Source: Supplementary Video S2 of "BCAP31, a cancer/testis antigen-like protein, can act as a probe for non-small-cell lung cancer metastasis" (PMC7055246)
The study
The authors raise or lower BCAP31, a protein of the endoplasmic reticulum, in three human lung cancer cell lines (A549, PLA-801D, GLC-82) and compare how the cells move, invade, grow and look.

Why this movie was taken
It is one of 23 live recordings, one per cell line and treatment. By the order listed in the supplement, this one is "AN": A549 cells transiently transfected (Lipofectamine 3000) with negative control siRNA, the control for the BCAP31 siRNA cells. The label is not printed in the frames. Cells are unlabelled and imaged by digital holographic microscopy (HoloMonitor M4, low-power 635 nm laser). Single panel, a tilted 3D-style view; there is no fluorescent marker. Grey level reports optical thickness, from 0 (black) to 14 µm (white) on the vertical bar; the horizontal scale bar is 200 µm. The methods give one image every 15 min for 96 h; no clock is printed, so the exact span of this file is unsure.

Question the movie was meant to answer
How do control A549 cells move, and how do their shape, area and thickness behave over time?

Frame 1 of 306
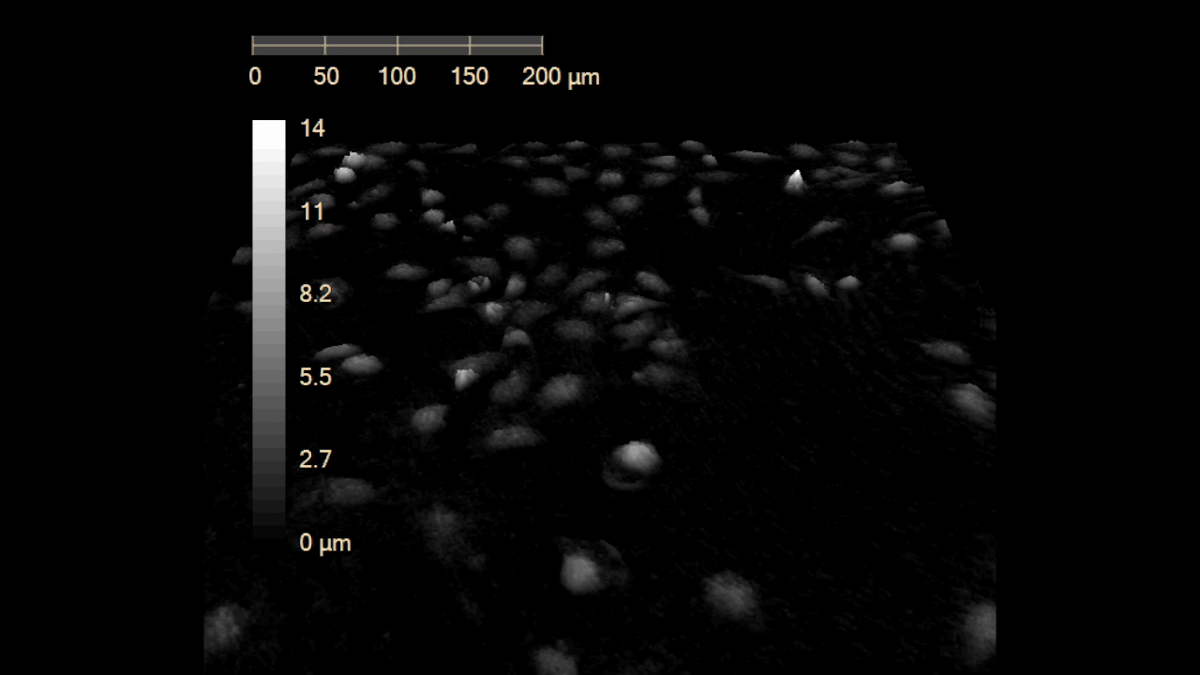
These are A549 cells, an epithelial line from a human lung adenocarcinoma, attached to the dish floor and presumably carrying a control siRNA that should leave BCAP31 intact. In cells like these, actin polymerisation pushes out a thin lamella, integrin adhesions grip the substrate, and myosin II pulls the rear forward, while cadherin contacts tend to hold neighbours together. BCAP31 sits in the ER membrane, where it helps sort and export newly made membrane proteins, so its loss could plausibly alter adhesion and spreading. This recording sets the baseline for movement, shape, area and thickness. Nothing is labelled: contrast comes from the phase delay caused by protein-rich cytoplasm and nucleus, so thin lamellae can nearly vanish.

The culture is now subconfluent. Many cells sit in a loose patch, with bare substrate beside it for them to move or divide into. Most are low, oval or elongated mounds a few micrometres thick, as expected of adherent, spread cells. A few are compact and much thicker, which could mean mitotic rounding, weak attachment or dying cells after transfection; one frame cannot separate these. Two foreground cells combine a thick body with a faint, one-sided rim, probably a spread lamella, though a phase artefact is possible. Direction and speed cannot yet be judged.

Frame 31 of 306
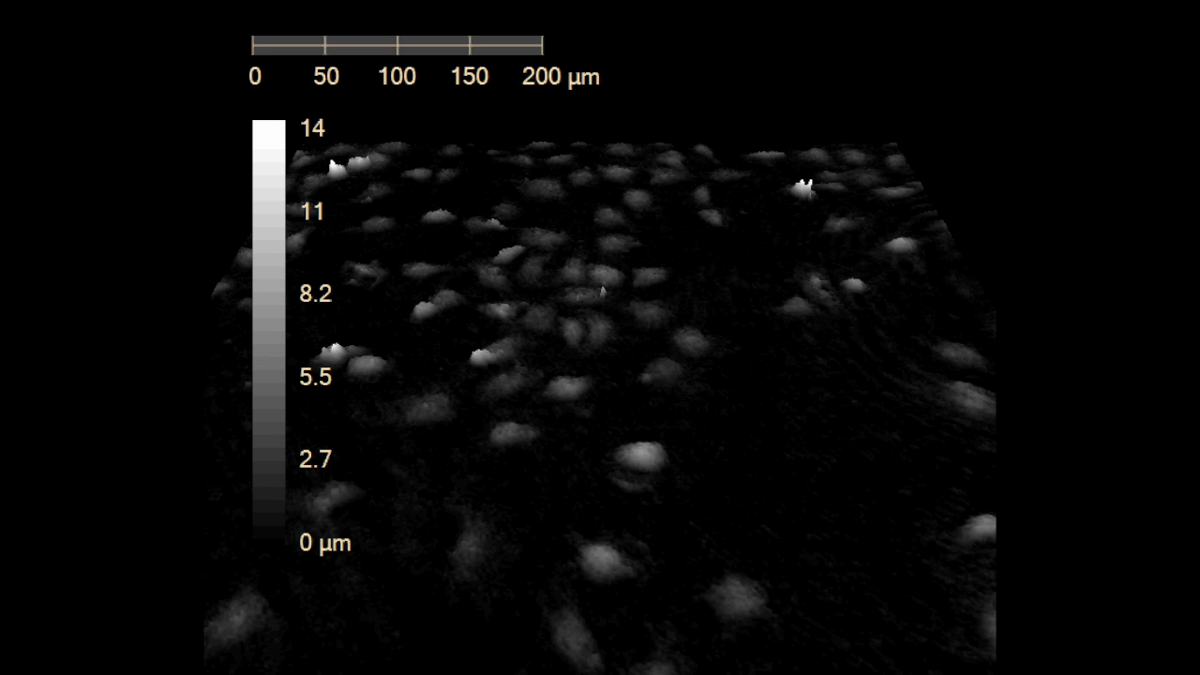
The control cells crawl individually and remodel their shape while the patch stays loosely together. A cell at the patch's open edge edges into bare substrate, but most of that space remains empty. Inside the patch, one elongated cell moves up against a neighbour, so the close pair there looks more like new contact than sister cells from a division.

The nearer of the two foreground cells moves its thick body toward its faint rim. This fits a lamella gripping ahead while myosin II brings the body forward, although the rim could still be a phase artefact. Another cell at the patch's near border becomes lower and broader, as expected when adhesions spread cytoplasm over more substrate.

Several compact cells stay thick, and one shifts alongside a thinner neighbour; I see no clear division among them. Stress or weak attachment may explain some, but mitosis is not excluded: the first frames barely differ, perhaps because images are repeated, so elapsed time and speed remain uncertain.

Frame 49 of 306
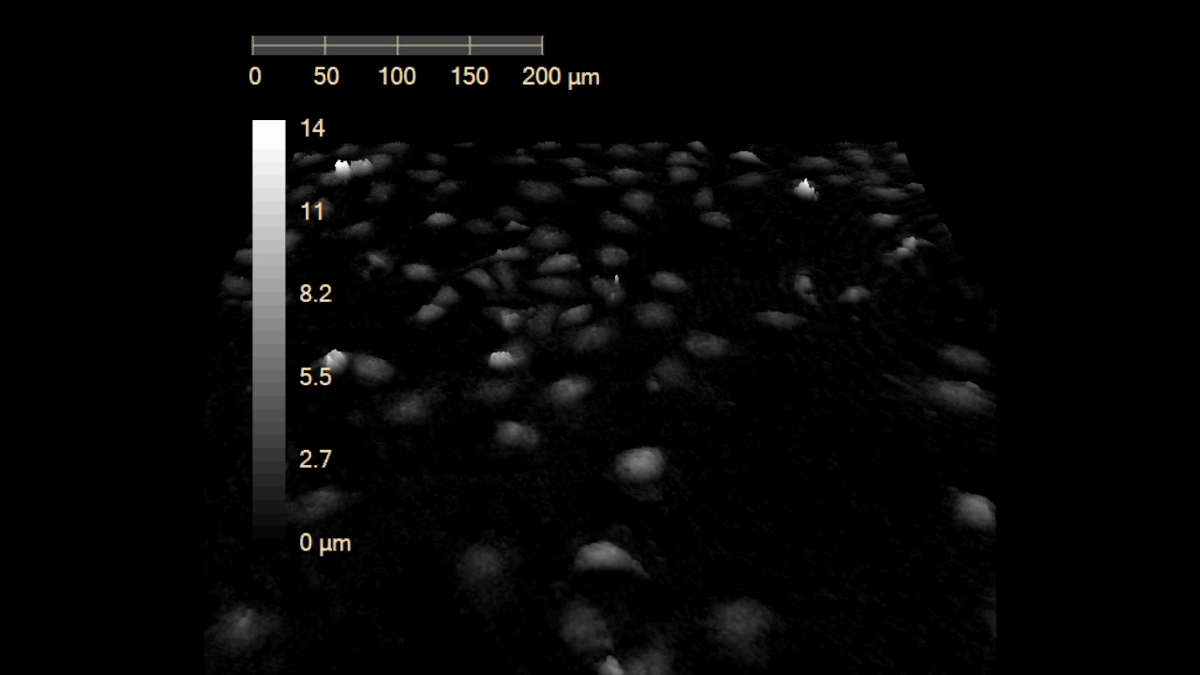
The control cells keep crawling and changing shape, and one probably divides. At the far edge, beyond the bare area, a low cell becomes compact and much thicker, then gives way to two adjacent bodies that are still paired now. That order fits mitosis: the cell loosens its adhesions, cortical actomyosin rounds it, and cytokinesis splits it. A neighbour moving alongside is not excluded. By contrast, other thick, jagged cells stay thick without splitting, which favours stress or loose attachment, although elapsed time is uncertain.

The nearer foreground cell elongates, shortens, then becomes a crescent, so its protrusion and contraction are being repositioned rather than held on one steady axis. Within the patch, the close pair noted earlier moves apart and several neighbours become more elongated, suggesting that contacts here are weak enough to be exchanged. A cell at the open edge stretches slightly further into bare substrate, but most of that space stays empty, so there is no collective advance.

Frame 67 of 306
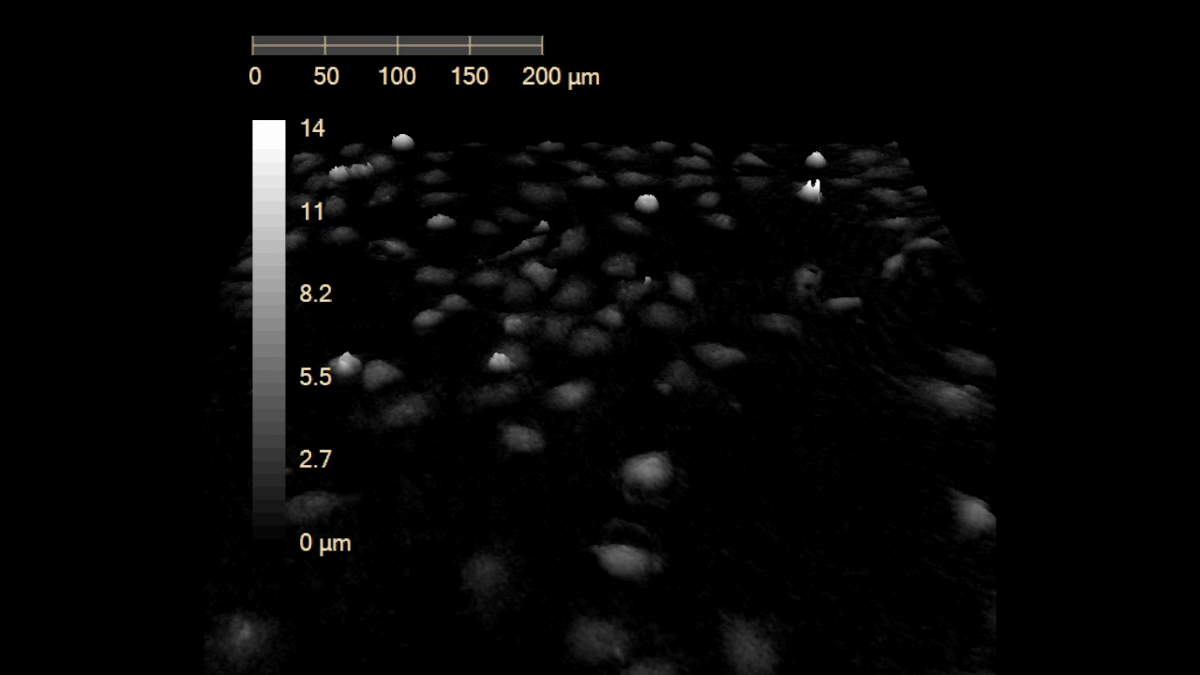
Three cells probably enter mitosis, while the earlier suspected division gains support. Toward the far side, three low cells are replaced in place by compact, smooth, much thicker domes. This is what mitotic rounding would produce: adhesions loosen and cortical actomyosin tension with osmotic pressure pulls the cell into a ball. Each recorded image seems to be repeated for several frames, so the rounding falls within one true time step. None has divided yet, so detachment remains possible. Beyond the bare area, the paired bodies have become two lower, separated cells, as expected of daughters that re-spread and crawl apart.

The nearer foreground cell broadens from a crescent to an oval, with a faint arc now on its far side; a new lamella would explain this, although a phase artefact could too. In the patch, a spindle-shaped cell moves its thicker end forward while trailing a thin tail, probably a slowly releasing rear. Neighbours keep rearranging, and the bare area remains largely open.

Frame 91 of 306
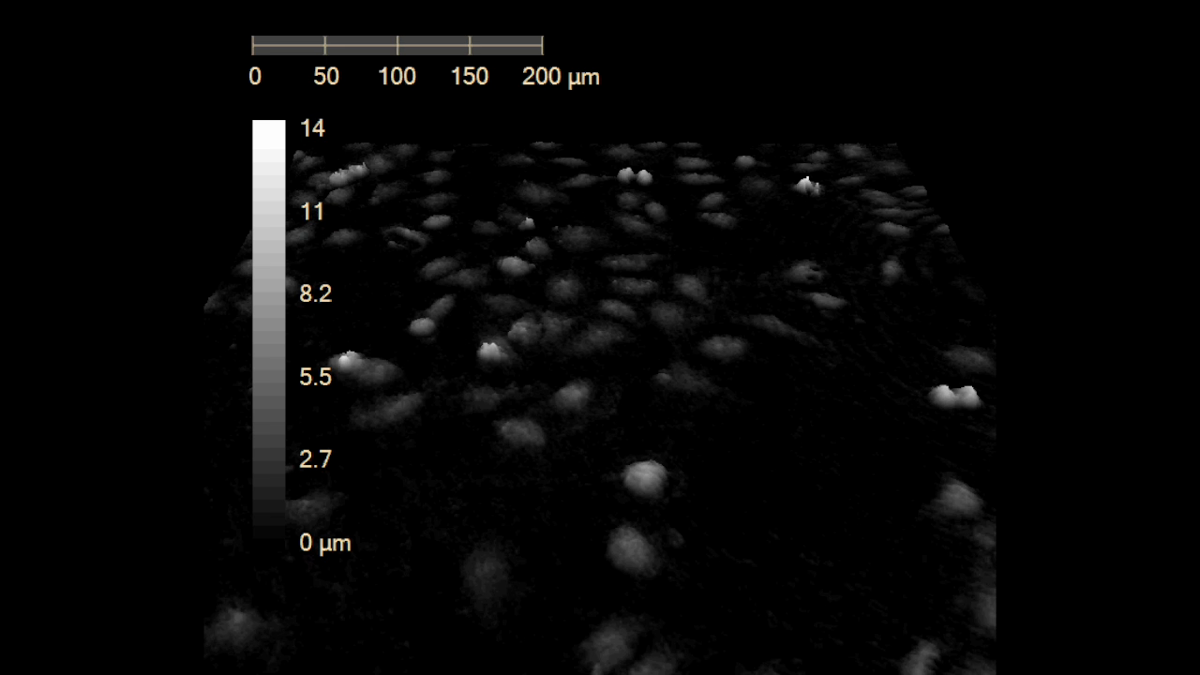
The control cells are actively proliferating: all three domes from the last note were mitotic, which makes detachment unlikely. The central one cleaves into two touching bodies and the far-left one becomes two-lobed, then flattens. The one near the far edge beyond the bare area is replaced by two lower bodies. The daughters flatten within about one recorded step, as expected when cortical tension falls and integrin adhesions re-form.

Two more cells follow. A low, elongated cell at the right margin rounds into a dome about 12 µm thick, roughly three times its earlier thickness, and is now bilobed, so the actomyosin ring has probably constricted; a far central cell also rounds and is now a pair. Low, rounded and cleaved states fall in successive distinct images, so the visibly rounded stage lasts only one or two sampling steps, consistent with the stated 15 min interval or a somewhat longer one.

The jagged thick cells still do not divide. The spindle-shaped cell has lost its tail and shortened, supporting rear release. The nearer foreground cell becomes triangular, then compact, and its faint arc fades, so the lamella reading remains unproven.

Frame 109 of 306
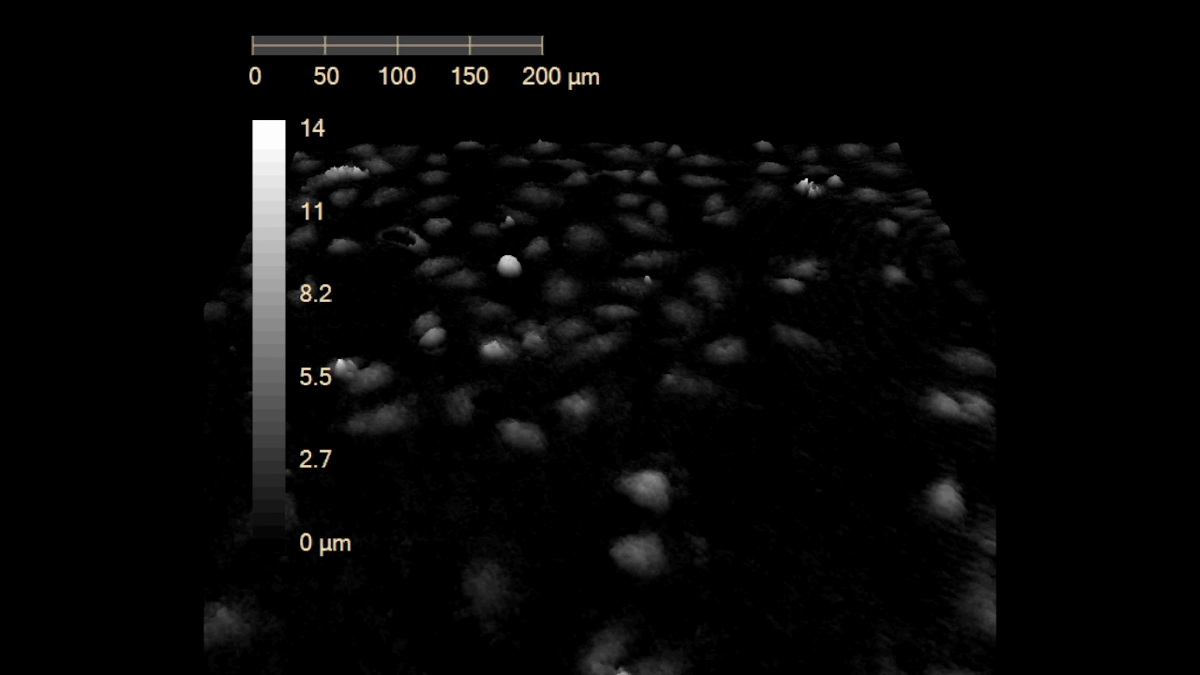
The control population keeps cycling: one division finishes as another cell enters mitosis. The bilobed cell at the right margin becomes two lower, elongated bodies by the next recorded image, then stays as a broad adjacent pair. This confirms cytokinesis, with cortical tension presumably falling as the daughters rebuild adhesions. The far central pair flattens more gradually. Within the patch, a moderately thick cell elongates, then becomes a compact, very thick dome in one step. Mitotic rounding best explains this, but cleavage has not yet followed.

Interphase cells mostly reshape locally. The two foreground cells change outline but barely travel, whereas a cell beside the bare area crawls up to its neighbour, and a thin spindle nearby shortens and thickens, as if contracting its tail. The bare area stays open, so movement remains individual.

The jagged thick cells still do not divide. One far-left cell looks increasingly hollow; a large vacuole is possible, but a phase-reconstruction error is at least as likely.

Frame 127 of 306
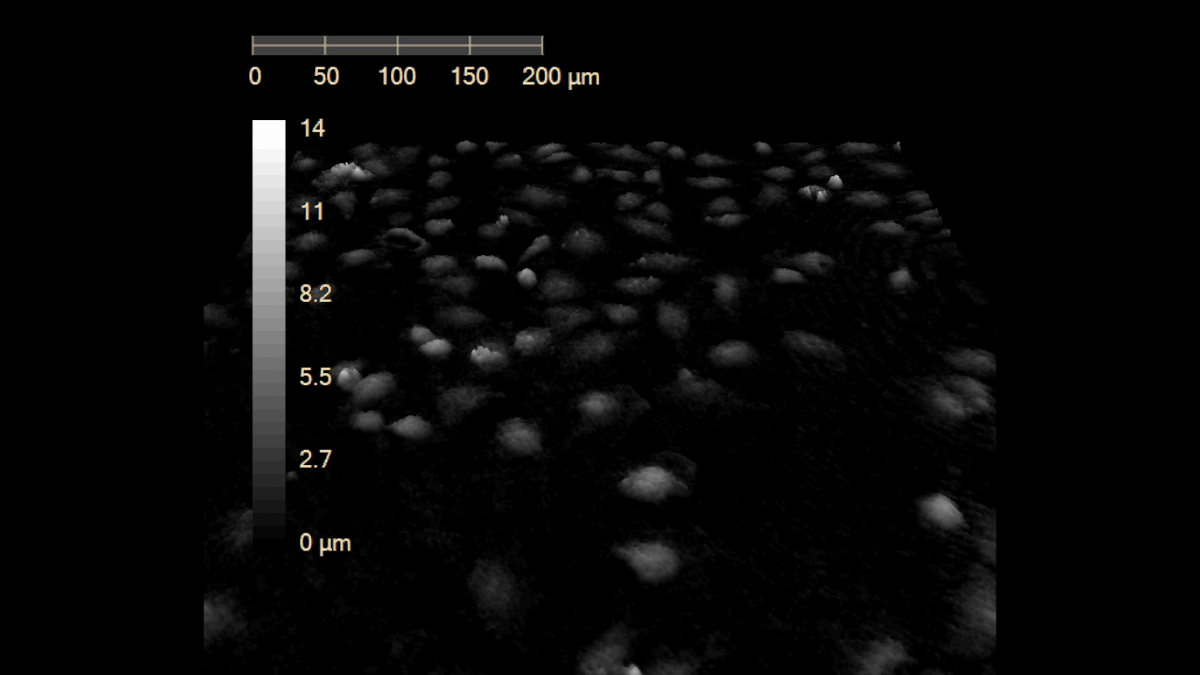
Two control cells complete cleavage, so the population is still dividing while attached. The very thick dome in the patch broadens, pinches into two lobes and separates, confirming that it was mitotic. A low, elongated cell at the patch's near border goes through the whole sequence in successive recorded images: rounded, cleaved, then two lower daughters. They move apart along the division axis with tapered ends facing each other, as if a thin intercellular bridge were still being stretched, though none is resolved. Re-spreading is not always symmetrical: of the dome's daughters, one is already flatter while its sister stays compact.

The older pair at the right margin becomes thinner and broader, consistent with rebuilt adhesions. The farther foreground cell develops a thin, one-sided skirt that persists over successive images, which favours a real lamella, yet its body hardly travels. A cell near the right margin becomes more compact and thicker; contraction or early rounding could explain this. The jagged cells still do not divide.

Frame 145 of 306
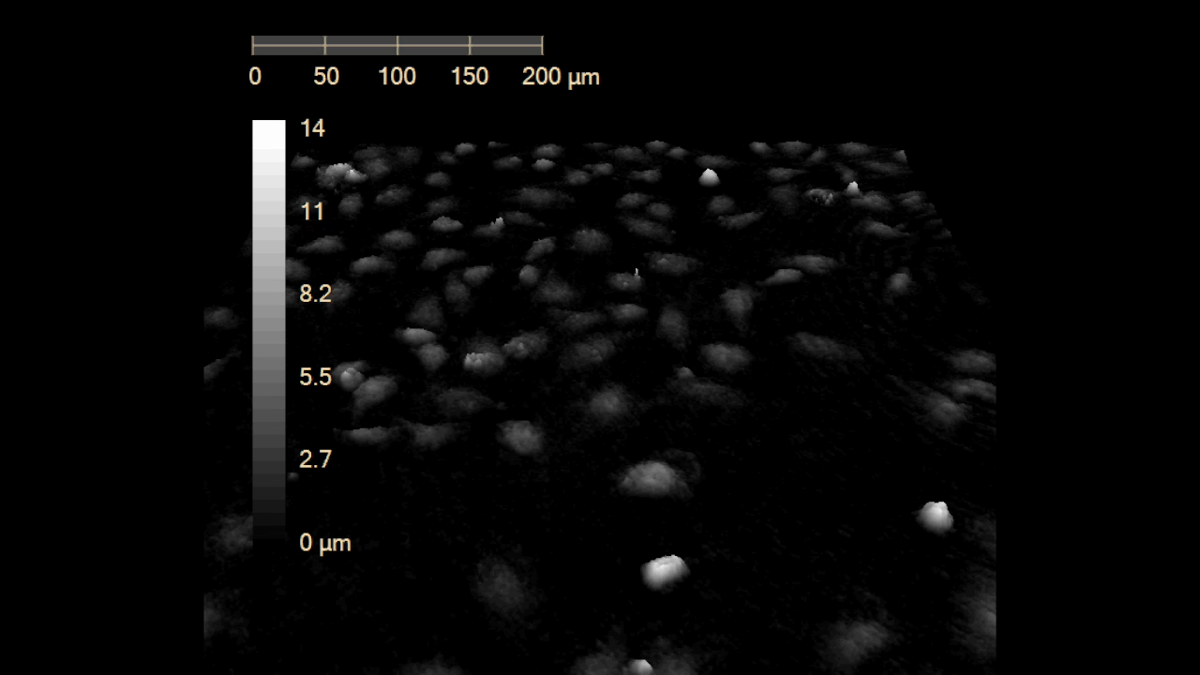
Three more control cells round up, so the population keeps cycling. The nearer foreground cell withdraws its tapered end and broadens, then becomes a thick, smooth dome in one recorded step, roughly doubling its thickness to about 10 µm. It is now oblong with no clear furrow, perhaps elongating toward anaphase. The thickening cell near the right margin stays oval for several images before becoming a much thicker, bumpy dome, which favours early rounding over simple contraction. A far central cell also rounds abruptly. Mitosis is the likely cause in all three, as cortical tension replaces spreading, but none has visibly cleaved.

Earlier daughters return to interphase shape. Those at the patch's near border flatten into thin, elongated cells, presumably as integrin adhesions mature, and the older right-margin pair pulls apart. A close pair within the patch also lowers, one member stretching out while the other turns aside.

The hollow far-left cell's ring has gone, leaving an ordinary mound, so a reconstruction error now seems likelier than a vacuole. The bare area is being settled slowly: single cells now cover about 12% of it, up from about 4% at the start, without a continuous front.

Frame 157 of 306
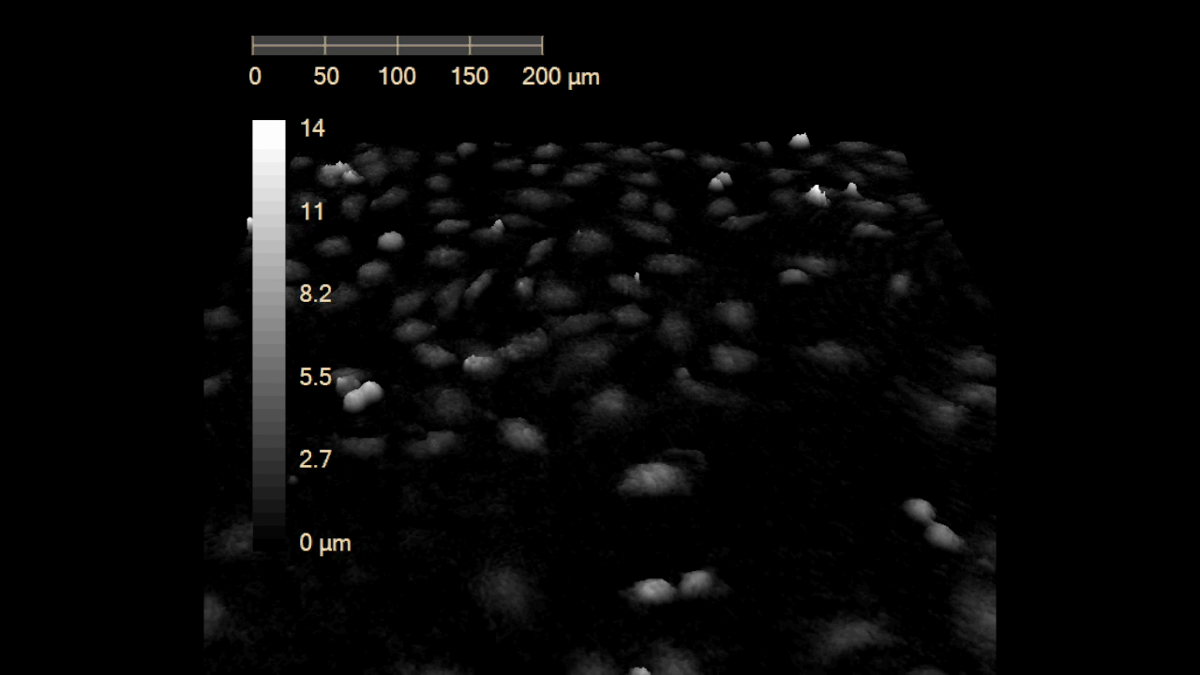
All three cells that had rounded were mitotic, and each has now divided. The nearer foreground cell and the right-margin dome split first, in the same recorded step; the far central cell stays round one step longer before pairing. In the foreground, the daughters become lower and develop faint skirts at their outer ends, so re-spreading probably starts at the poles, away from the cleavage plane. This is where actin-driven lamellae commonly help daughters pull apart. The right-margin sisters also flatten but remain close, with a small link between them that could be an intercellular bridge.

A low cell at the patch's left border rounds in one step and is two-lobed in the next, so cytokinesis follows rounding quickly here. Another patch cell and one at the far edge have just thickened and may be entering mitosis.

The farther foreground cell keeps its thin skirt, now more arc-like, without advancing: spreading alone is not producing net migration. The bare area continues to gain scattered cells, now partly through division at its margins, but no sheet advances into it.

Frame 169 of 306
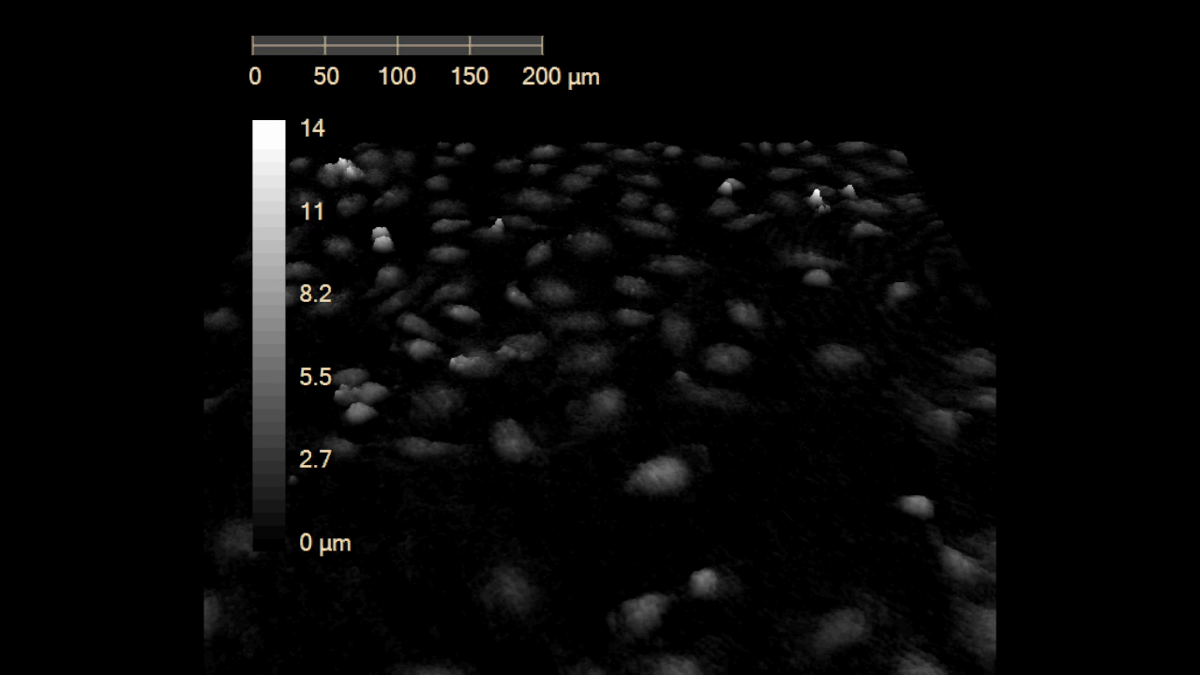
The population keeps dividing, and recent daughters now disperse while re-spreading at unequal rates. The thick patch cell flagged earlier becomes a taller, smooth dome, then two stacked bodies, so it was mitotic. The thick cell at the far edge gives way to lower bodies, probably daughters, though crowding there prevents certain pairing.

At the patch's left border, both daughters separate as compact balls before flattening, as expected when cortical tension drops and adhesions rebuild. The right-margin sisters first stretch with their ends facing, then draw apart; one is now compact and the other low and elongated, so any bridge between them has probably thinned or severed. In the foreground, one daughter broadens and moves away while its sister stays compact, perhaps because their adhesions differ.

The farther foreground cell keeps its faint outer arc while its body shifts slightly toward it and stays low and broad, which favours a real lamella. A jagged far cell briefly appears lower, then thick again, which makes its thickness reading unreliable. The foreground daughters add to the scattered cells settling in the once-bare area, which still has no continuous front.

